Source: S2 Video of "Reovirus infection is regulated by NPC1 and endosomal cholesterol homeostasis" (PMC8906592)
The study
The authors ask whether NPC1, a membrane protein of late endosomes and lysosomes that moves cholesterol out of them, matters for infection by mammalian reovirus, a nonenveloped virus, and if so at which step. They compare human brain microvascular endothelial cells (HBMECs) that are wild type, NPC1 knockout (KO), or KO with NPC1 put back (KO+).

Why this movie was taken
It is the KO member of a set of three live movies (wild type, KO, KO+). Purified virions labelled with Alexa Fluor 647 (cyan) were added at 10,000 particles per cell at 4°C for 45 min to synchronise infection; the inoculum was then replaced with fresh medium and filming began. Grey is brightfield; no cell structure is fluorescently labelled. Single panel, 63x objective. The printed clock runs from 0 to 36 min 43 s over 68 frames, about 33 s per frame (the caption says about 25 s). Scale bar 10 µm.

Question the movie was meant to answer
In cells lacking NPC1, where are the labelled virus particles over time, and do their position, movement or grouping change, and when?

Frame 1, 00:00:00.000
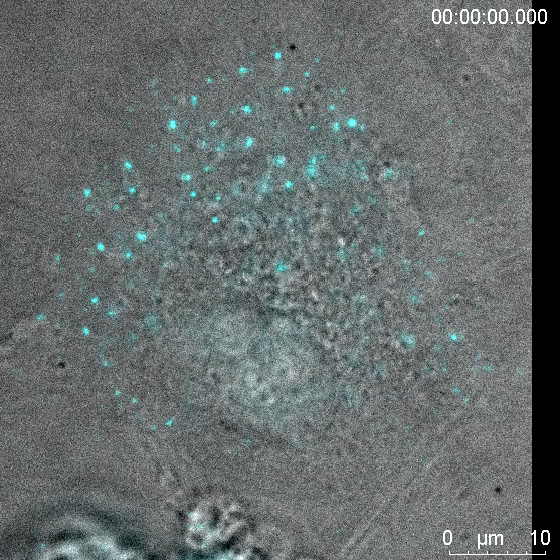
This endothelial cell lacks NPC1, the protein that exports cholesterol from late endosomes and lysosomes, and it has just been loaded with reovirus. From other work, reovirus binds surface glycans and receptors such as JAM-A, enters largely by clathrin-mediated endocytosis, and is carried along microtubules toward late endosomes near the nucleus. There, acid-dependent cathepsins strip its outer capsid so that the core can cross into the cytosol. Without NPC1, cholesterol builds up in those compartments; the movie asks whether particle transport or grouping changes as a result.

At time zero the virions are most likely still bound at the surface, because the 4°C step permits attachment but blocks endocytosis. The Alexa 647 puncta fit this: they are discrete, scattered mainly over the thin outer cytoplasm and densest on the side away from the nucleus, with no large perinuclear cluster. The smooth, rounded region is probably the nucleus, beside a granular, organelle-rich zone. Blurred puncta over this thicker cell body are probably virions above or below focus. Virions are smaller than the resolution limit, so brighter spots may be several together. With no membrane or endosome marker, a bound particle cannot be told from one just internalised, and the label follows capsid protein rather than successful uncoating.

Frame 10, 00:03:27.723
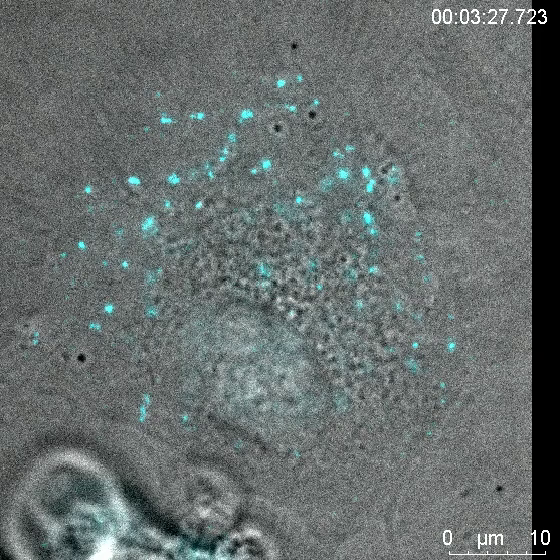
The virions begin to shift inward, but unevenly, most likely while still attached to the plasma membrane or just beneath it. At the tip of the front, puncta move about 2 to 3 µm toward the cell body, at 0.7 to 0.8 µm per minute, while puncta on the far flank shift by less than about 1 µm. Debris fixed outside the cell stays put, so stage drift does not explain this. The slow creep fits rearward flow of cortical actin, or contraction of the cell margin on rewarming, better than microtubule motors, which typically make independent runs near 1 µm per second.

The shoulder beside the ruffling edge is different. Several puncta draw together there at about 2 min, the group shifts 3 to 4 µm along the margin in about 70 s, and in the last 23 s a bright clump appears about 3 µm further in. If it is the same material, that is too fast for the shared creep, so a local membrane fold or motor-driven carriers may already be acting.

Beside the nucleus, several separate puncta close up into a short row. These may be particles crowded along actin folds, or early endosomes fusing. No perinuclear cluster has formed, and this early gathering cannot yet be attributed to NPC1 loss.

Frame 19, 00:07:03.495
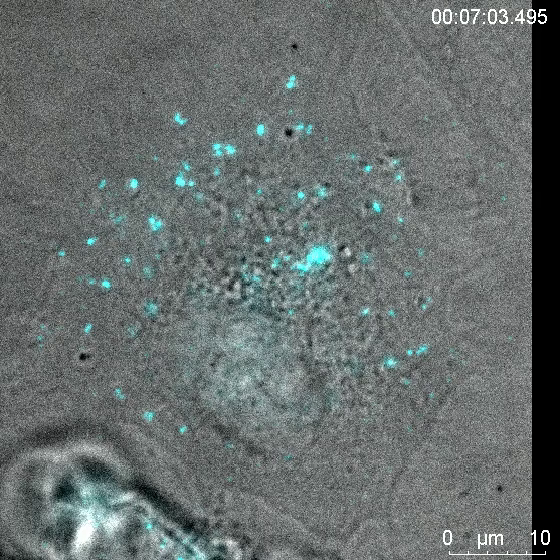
The virions on one flank now gather into a single large group that moves into the organelle-rich zone. Between about 4.5 and 6 min, two bright clumps and the puncta between them close into a patch about 4 µm long, which travels inward at roughly 2 µm per minute, stopping several µm short of the nucleus. A patch this large holds many virions. It could be clustered endosomes drawn along microtubules, or surface-bound particles swept over the cell body by cortical actin; its slow, steady travel does not decide between them.

Fainter puncta also collect among the granules just in front of the nucleus, from about 4 min. They could be a first small delivery of virions, or particles on the surface above the organelles.

Most other virions remain dispersed, and those along the front edge still creep inward and pair up, so gathering is local rather than cell-wide. The short row beside the nucleus has come apart into separate puncta, one shifting outward: those particles had not fused, and inward flow is not uniform.

Seven minutes is probably early for late endosomes, so NPC1 loss need not explain this cluster.

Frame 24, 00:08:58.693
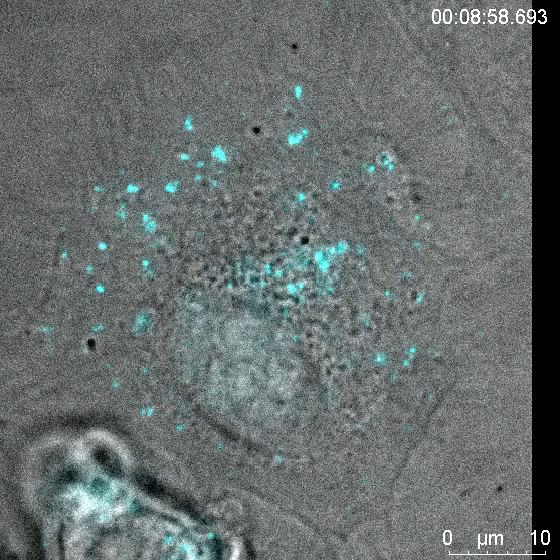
The large virion group comes apart instead of condensing, so it was probably several carriers or surface clumps held close together, not one fused endosome. Its inward travel has nearly stopped. Over about 90 s the compact patch loosens into distinct puncta: some remain in place, a few extend back toward the periphery, and others lie through the granular zone, the nearest within a few µm of the nucleus. Cargo switching between opposing microtubule motors could spread endosomes this way, as could relaxation of a cortical actin fold; neither is labelled.

Virions at the front edge keep gathering. One pair closes into a single bright patch, and another spot joins its neighbours by moving mainly sideways, about 2 µm in the last 23 s. That is faster than the slow front-edge creep, so local forces or carrier movement are probably added to cortical flow. Two blurred spots beside the nucleus also meet.

Most virions still lie outside the perinuclear region, and grouping is reversible, so no lasting block attributable to NPC1 loss is evident.

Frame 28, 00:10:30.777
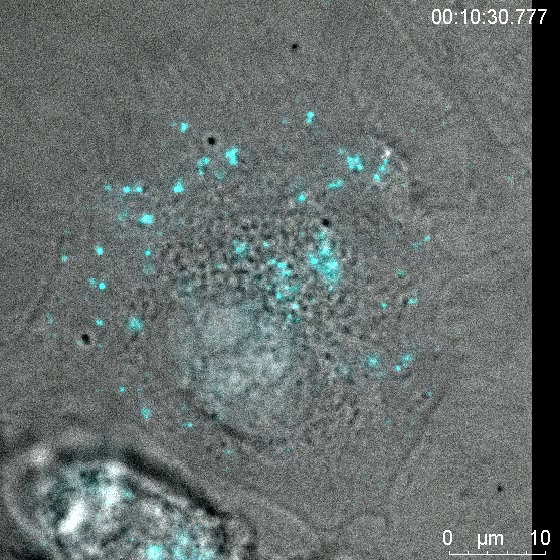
The virions in the organelle-rich zone are drawn together and spread again, so this region probably holds several separately moving carriers. The large group re-compacts about 23 s into the interval, correcting the impression that it was simply dispersing. It then resolves into two loose clusters a few µm apart, one now close to the nuclear margin. Inward delivery may therefore be continuing without NPC1, although these virions could still lie above the organelles.

At the front edge, a bright clump hardly moves for about 45 s, then travels roughly 6 µm sideways in the next 45 s, while a spot ahead of it creeps inward at under 2 µm per minute. Inward cortical flow alone would not produce this pause and sideways run; intermittent motor transport or a moving membrane ruffle could. Most virions on the other flank scarcely advance.

The rounded neighbour repeatedly extends and retracts blebs, probably by cortical contraction, and may be stressed or detaching.

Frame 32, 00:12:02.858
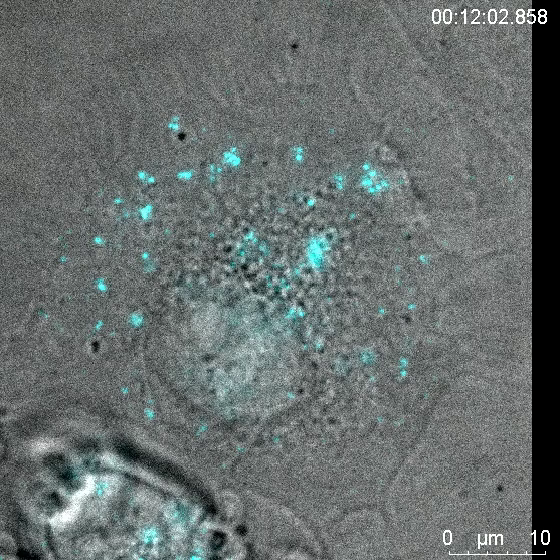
The virions in the organelle-rich zone now sort into one dense group and a thin scatter. The outer cluster tightens over the last 45 s or so into a compact patch about 3 µm long, still several µm from the nucleus. Its neighbour nearer the nucleus thins to a few separate puncta. The second cluster therefore did not build into a perinuclear store, weakening my earlier suggestion of continuing inward delivery; a slight focus shift, suggested by the changed nuclear outline, could exaggerate its loss.

Along the front edge, two groups join within about 23 s and creep inward, yet still show separate puncta at the end. They are probably crowded, not fused. One leading spot holds still for about 45 s, then moves inward nearly 4 µm in 45 s, several times faster than the slow front-edge creep. This could be a carrier engaging a motor or a local membrane retraction.

The flank virions barely advance, although one pair closes up. NPC1 loss has not stopped movement or grouping, but most particles remain outside the perinuclear region.

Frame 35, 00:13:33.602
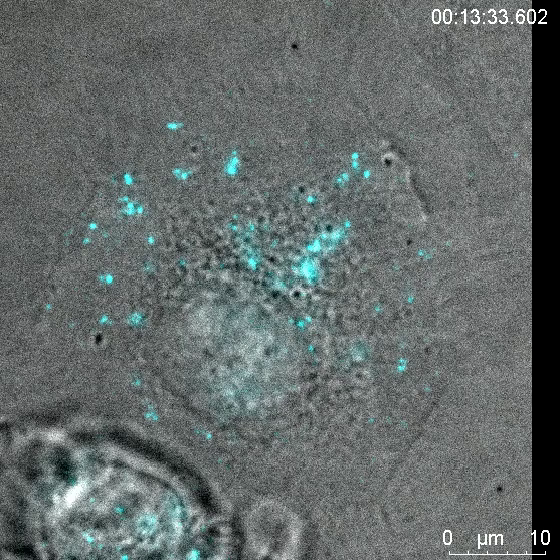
The virions on the ruffling flank now break ranks, and the dense group in the organelle-rich zone lengthens into a train, probably by recruiting some of them. The clump nearest that edge loosens within about 23 s and strings out toward the dense group. By the end only a few puncta remain ahead, while the train spans roughly 6 µm. Puncta cannot be followed individually, so the transfer is inferred.

The train's inner lobe advances about 2 µm in 90 s, still several µm short of the nucleus. An elongated, radial arrangement would suit carriers converging along shared microtubules, although particles swept along a surface fold could line up similarly. Thus the compact group was a stage in accumulation, not a fixed endpoint.

On the opposite flank, two groups shift outward by nearly 2 µm, mostly in the last 45 s. These virions had hardly moved before, so a local outward push, from an extending membrane or from carriers, acts on this flank and not on the train. NPC1 loss still permits gathering and inward movement at this stage; a matching wild-type timecourse is needed to judge any delay.

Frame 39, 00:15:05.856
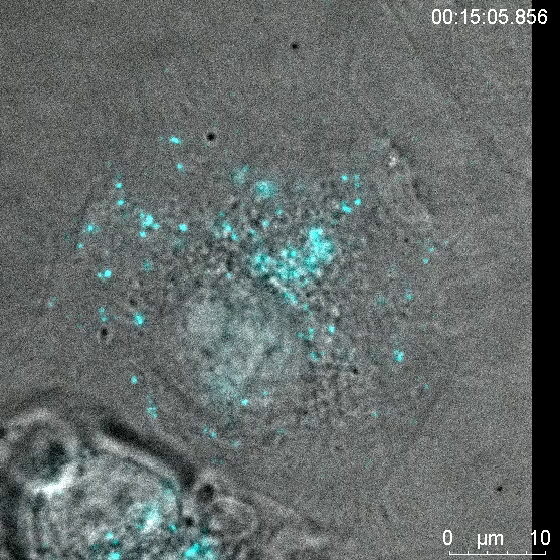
The virions are now building a broad accumulation beside the nucleus, the first clear gathering there. Within about 23 s, the narrow train opens into a curved band of separate puncta. It then partly re-tightens, ending about 9 µm across with its inner edge almost at the nuclear margin. A slight focus change may reveal some puncta, but the group persists, so my 12-minute doubt about inward delivery was premature. Many carriers probably share this zone without fusing; it may surround the microtubule-organising centre, though no marker confirms this or that the virions are inside.

Virions elsewhere follow in bursts. A front-edge clump holds still for about 45 s, then moves inward about 4 µm in the next 45 s, blurring over the thicker cell body; intermittent motor transport fits this better than steady cortical flow. The opposite flank raises a curved membrane fold under the virions that had shifted outward. One group there moves back inward by about 2 µm in the last 23 s. Because the membrane itself is remodelling at this spot, virions carried by the fold are at least as likely as motor transport.

NPC1 loss therefore does not prevent inward gathering by 15 min; uncoating remains untested.

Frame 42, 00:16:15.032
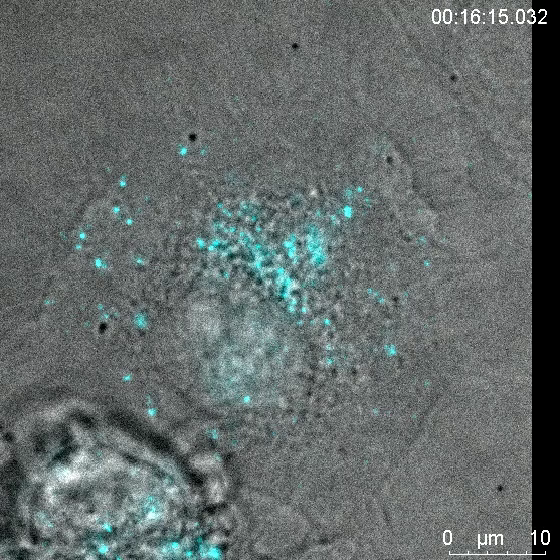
The virions now occupy a wider organelle-rich zone on the nuclear side facing the front edge, because scattered groups join the dense accumulation while it loosens. One clump travels about 4 µm inward in the first 23 s, if I have matched it correctly, opens into a row of puncta, then slows as it reaches this zone. The blurred front-edge clumps also move in and disperse. By the end, puncta span about 13 µm, with a diagonal band at the nuclear margin. A fast run followed by slowing suits carriers on microtubules entering a crowded perinuclear region; a focus shift may exaggerate the spread.

Near the ruffling edge, neighbouring virions draw together and briefly line up in a thin streak reaching toward the accumulation, then round up again. This could be a tubular endosome, a shared track or a membrane fold.

Many flank virions barely move, so delivery is uneven. Without NPC1, virions still gather near the nucleus, and the separate puncta argue against one fused compartment.

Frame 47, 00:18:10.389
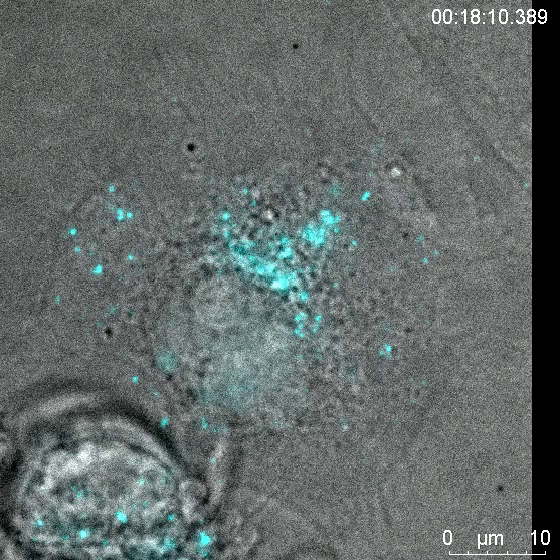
The virions now pack down against the nucleus, so the widening seen at 16 min was transient. After loosening around 17 min, the accumulation draws in from the front of the organelle-rich zone. Over the last 45 s or so it tightens into a dense band about 10 µm long at the nuclear margin, with a tail of separate puncta extending along the nucleus. A second compact group persists toward the ruffling edge. Carriers clustering on microtubules, probably by dynein, could produce this; a slight focus shift may sharpen the band.

On the other flank, one clump travels about 5 µm toward the nucleus with a brief stall, blurring over thicker cytoplasm. Nearby debris, apparently riding on the cell, creeps inward less than 1 µm, so surface flow alone poorly explains the clump; it may be internalised. Most neighbouring virions stay peripheral.

Without NPC1, virions still concentrate beside the nucleus by 18 min, but this does not show cholesterol-dependent steps or uncoating are normal.

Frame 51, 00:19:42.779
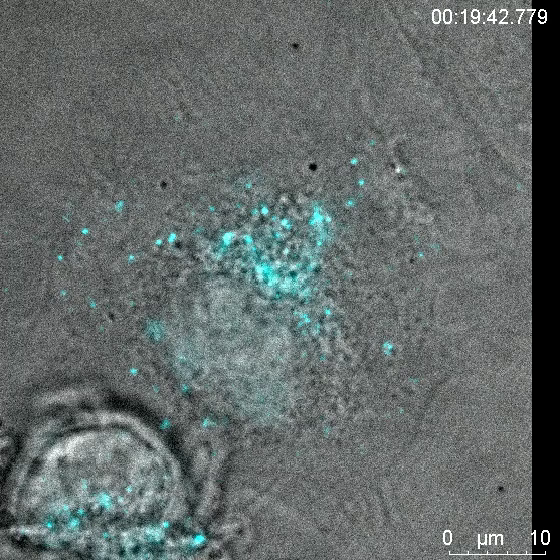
The perinuclear virions loosen again, so the 18-min band was not a stable end state. Within about 45 s it splits into clumps and then re-forms, ending as a dense focus at the nuclear margin with puncta curving up both sides of the organelle-rich zone. These are probably separate carriers moving among crowded organelles.

On the flank opposite the ruffling edge, one bright clump shifts about 4 µm in 23 s. By the next frame it has gone, and a pair of puncta appears several µm away, nearer the accumulation. Their identity is uncertain. Such speed suits motor-driven carriers, although this flank has also been folding its membrane. Dark debris, apparently on the cell surface, also travels nearly 5 µm over the last 70 s or so, so surface flow is a stronger alternative for slower movements than I allowed at 18 min.

At the ruffling edge, a clump moves outward and gives way to a row of puncta, so traffic remains two-way. Without NPC1, virions are still held mostly near the nucleus.

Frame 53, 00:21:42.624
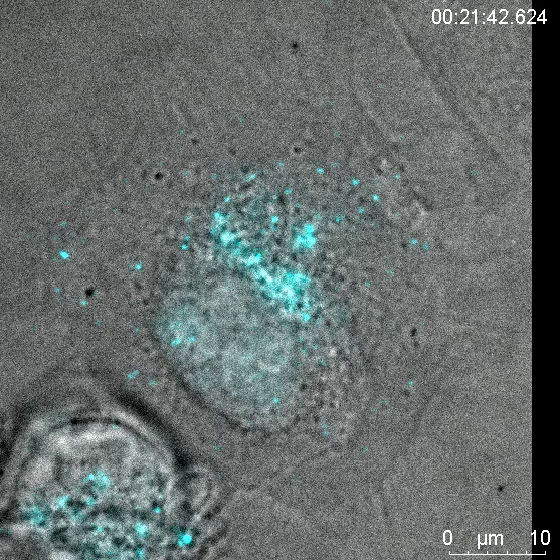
The perinuclear virions now consolidate into one continuous band against the nucleus, probably as separate carriers settle into the same crowded zone. In the first minute the dense focus spreads along the nuclear margin, with looser puncta in front. By the end the band is about 14 µm long and clings to the nucleus at its densest part. The clump toward the ruffling edge moves inward nearly 3 µm over the two minutes and rounds up, but remains separate.

Delivery also continues from the side: one clump probably shifts about 4 µm inward in the first minute, blurs over thicker cytoplasm and is then lost. The front and flanks hold fewer bright puncta, consistent with net inward transport, whether by dynein or surface flow. Sharp puncta over the nucleus probably lie above or below it. A dark margin has also sharpened around the nucleus and begins to run around the neighbouring granules, so it is probably the edge of the thick cell body; the body may be rounding up, or focus may have shifted.

Without NPC1, perinuclear concentration therefore strengthens by 22 min, which still does not show uncoating.

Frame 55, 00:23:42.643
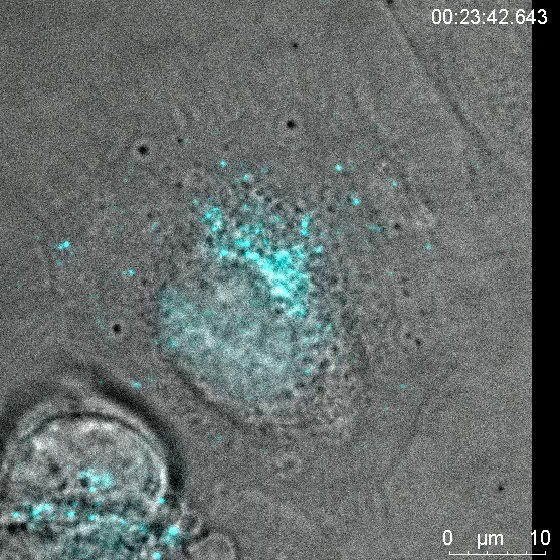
The virions are consolidating on one side of the nucleus as the neighbouring clump, still separate at 22 min, largely gives up its particles to the perinuclear group. In the first minute this clump opens into puncta that bridge to the band. By the end only a thin column points toward the ruffling edge, while the band's nearer half has thickened into a dense mass about 6 to 7 µm long. The other half loosens into puncta among the granules, so the continuous band was temporary. Carriers regrouping on converging microtubules could explain this.

A dark margin now curves around nucleus and granules together, marking the edge of the thick cell body. The body may be rounding up and heaping its organelles closer, or focus may have moved to a level where this edge is sharp; either could alter apparent density.

Two pieces of dark debris, apparently on the front surface, move outward by about 3 µm while the virions stay concentrated at the nucleus. This weakens the surface-flow alternative and favours internalised virions, unless the debris is only loosely attached.

A clump on the opposite flank hardly advances. Without NPC1, virions remain clustered but mobile near the nucleus at nearly 24 min; where they sit along the endosomal route is unknown.

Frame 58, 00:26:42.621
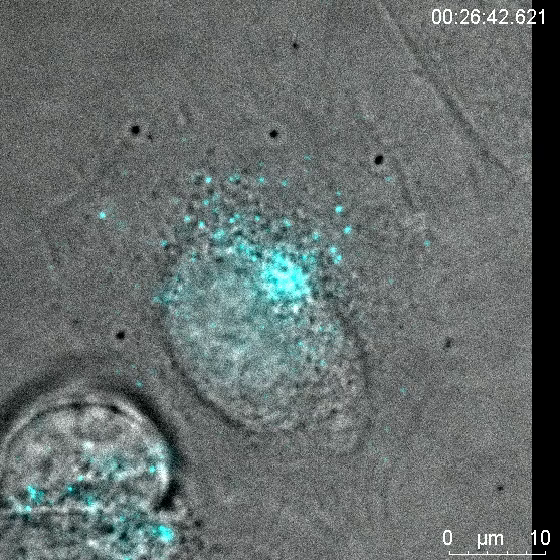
The virions now sort into a compact perinuclear focus and a looser halo of single carriers. Over two minutes the elongated mass rounds up into a focus about 5 µm across, which holds its place at the nuclear margin for the last minute. The rest of the band and the column toward the ruffling edge break into separate puncta among the granules in front. Dynein gathering carriers near a microtubule-organising centre would produce a round focus. In other cells, endosomal cholesterol favours dynein transport toward the nucleus through its sensor ORP1L, and blocking NPC1 with a drug clusters late autophagosomes there (PMC4906411). NPC1 loss could therefore reinforce this focus, but neither structure is labelled here.

Delivery continues: the stalled clump on the opposite flank stays put for a minute, then moves about 5 µm inward over two. Nearby debris moves outward about 3 µm in the last minute, but it had moved inward the minute before. Such erratic motion makes debris a poorer surface-flow tracer than I assumed at 24 min. The dark margin now encloses the nucleus and most of the granules as one oval, so the thick cell body may have rounded up; a focus shift could look similar and may exaggerate the halo.

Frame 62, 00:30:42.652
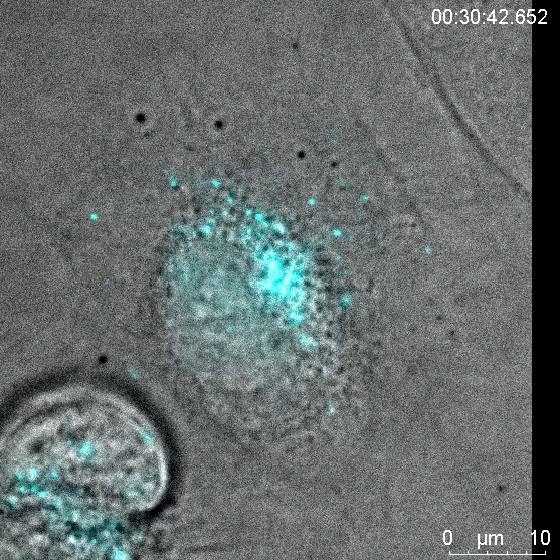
The perinuclear virions open out and regroup, so the compact round focus at 27 min was another passing stage. Over two minutes it loosens into puncta among the granules, with a second clump briefly forming along the nuclear margin. In the next minute most of the group re-tightens into an elongated mass. By the end this mass is about 8 µm long, flanking the nucleus, with a trail of puncta toward the front. Carriers repeatedly moving apart and regathering on converging microtubules would explain this better than fusion into one compartment, though the dark edge of the cell body fades, so a focus shift may affect apparent density.

Two pieces of debris over the front travel sideways by 5 to 8 µm, then stall, while the main virion group stays beside the nucleus. Virion position is therefore largely uncoupled from this surface movement, consistent with internalisation. A few peripheral virions remain, including one that shifts outward only about 1 µm overall. Without NPC1, perinuclear retention persists at 31 min; capsid removal is still unreported.

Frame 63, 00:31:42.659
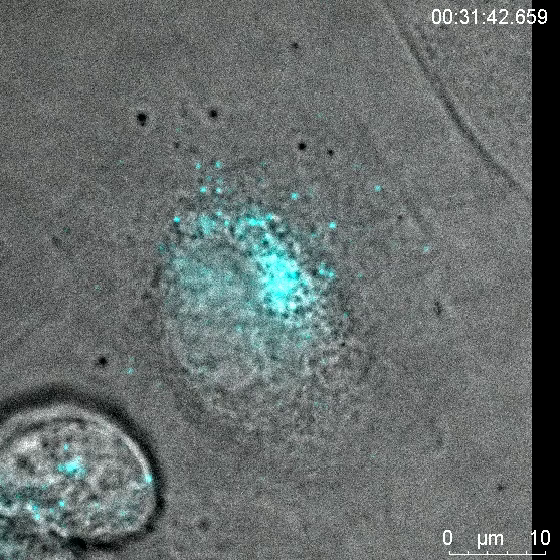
The perinuclear virions draw together again, so the accumulation keeps its position while its shape keeps changing. Over this minute the elongated mass shortens to a dense core about 6 to 7 µm long at the nuclear margin. Its far end empties, and a looser arc of puncta continues from the core around the front of the nucleus. The core hardly moves, as expected if separate carriers are held in a crowded perinuclear zone. The nuclear outline is clearer, so a focus change may add to the apparent tightening.

The remaining front virions behave differently. Several puncta, if matched correctly, shift outward by about 1 to 2 µm, alongside about 1 µm of outward movement by nearby debris. They may still be on the surface, or in cytoplasm that moves with it, whereas the core is probably internalised.

The rounded neighbour changes most. It loses contact with the flat, granular base beneath it, which carried many virions and has now largely drawn out of view, and its own margin closes into a smooth dome. The base may be its own skirt pulled up as it detaches, or part of an adjoining cell retracting. Its virions leave with it, so cell contraction alone can relocate particles.

Without NPC1, virions remain gathered beside the nucleus at 32 min.

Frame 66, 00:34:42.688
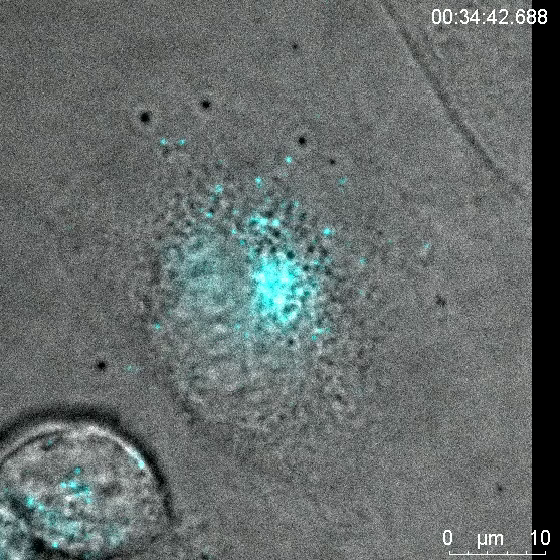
The perinuclear virions stay anchored beside the nucleus while the arc joined to them breaks up. Over the first minute the dense core rounds up, then it broadens to about 6 by 7 µm, its centre shifting by only about 1 µm. By the end a smaller clump among the granules in front is separated from the core by a gap, and the far arm of the arc has thinned to a few puncta. Separate carriers held in a shared zone still explain this best; the blurring nuclear outline and sharper granules indicate a focus shift, which could deepen the gap.

At the front, a pair of puncta, if matched correctly, moves outward about 4 µm, mostly in the last minute, while nearby debris moves about 1 µm or less. Co-movement with the surface, my 32-min suggestion, therefore fits these virions less well; outward motor transport or a local membrane movement is possible.

The rounded neighbour's lobe shifts and its virion clump opens into puncta. Without NPC1, perinuclear retention persists near 35 min.

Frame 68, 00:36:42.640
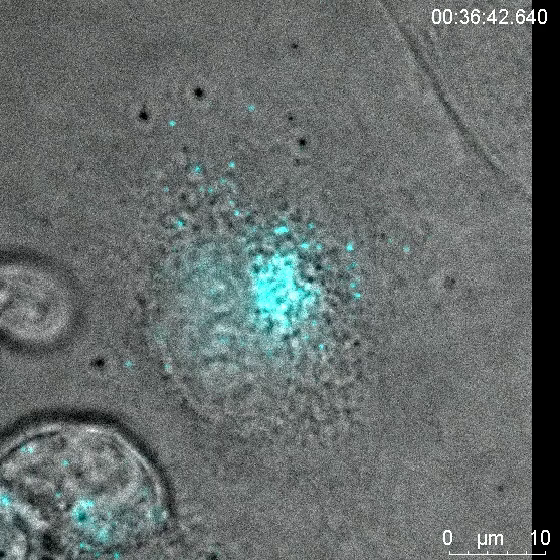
The perinuclear virions end the movie as one persistent accumulation beside the nucleus. Over the first minute the core stays compact, then it opens slightly to about 7 by 8 µm, while its centre shifts by less than about 1 µm. The separate clump in front shrinks, and a few puncta now span much of the gap I described at 35 min, so that separation was temporary. Carriers exchanging within a shared, probably microtubule-organised zone would explain a fixed position with changing shape.

The sparse front virions again move outward: the pair closes up, then one spot remains about 2 µm farther out, and another, if matched correctly, travels about 6 µm. Nearby debris moves at most about 1.5 µm, favouring outward transport or local membrane movement over shared surface drift.

A rounded body without visible virions enters nearby, probably a drifting cell or detached bleb.

Without NPC1, virions therefore still gather and stay near the nucleus through 37 min. Any NPC1-dependent step probably lies after this gathering, but only the wild-type and KO+ movies can exclude a delay, and uncoating needs a separate assay.

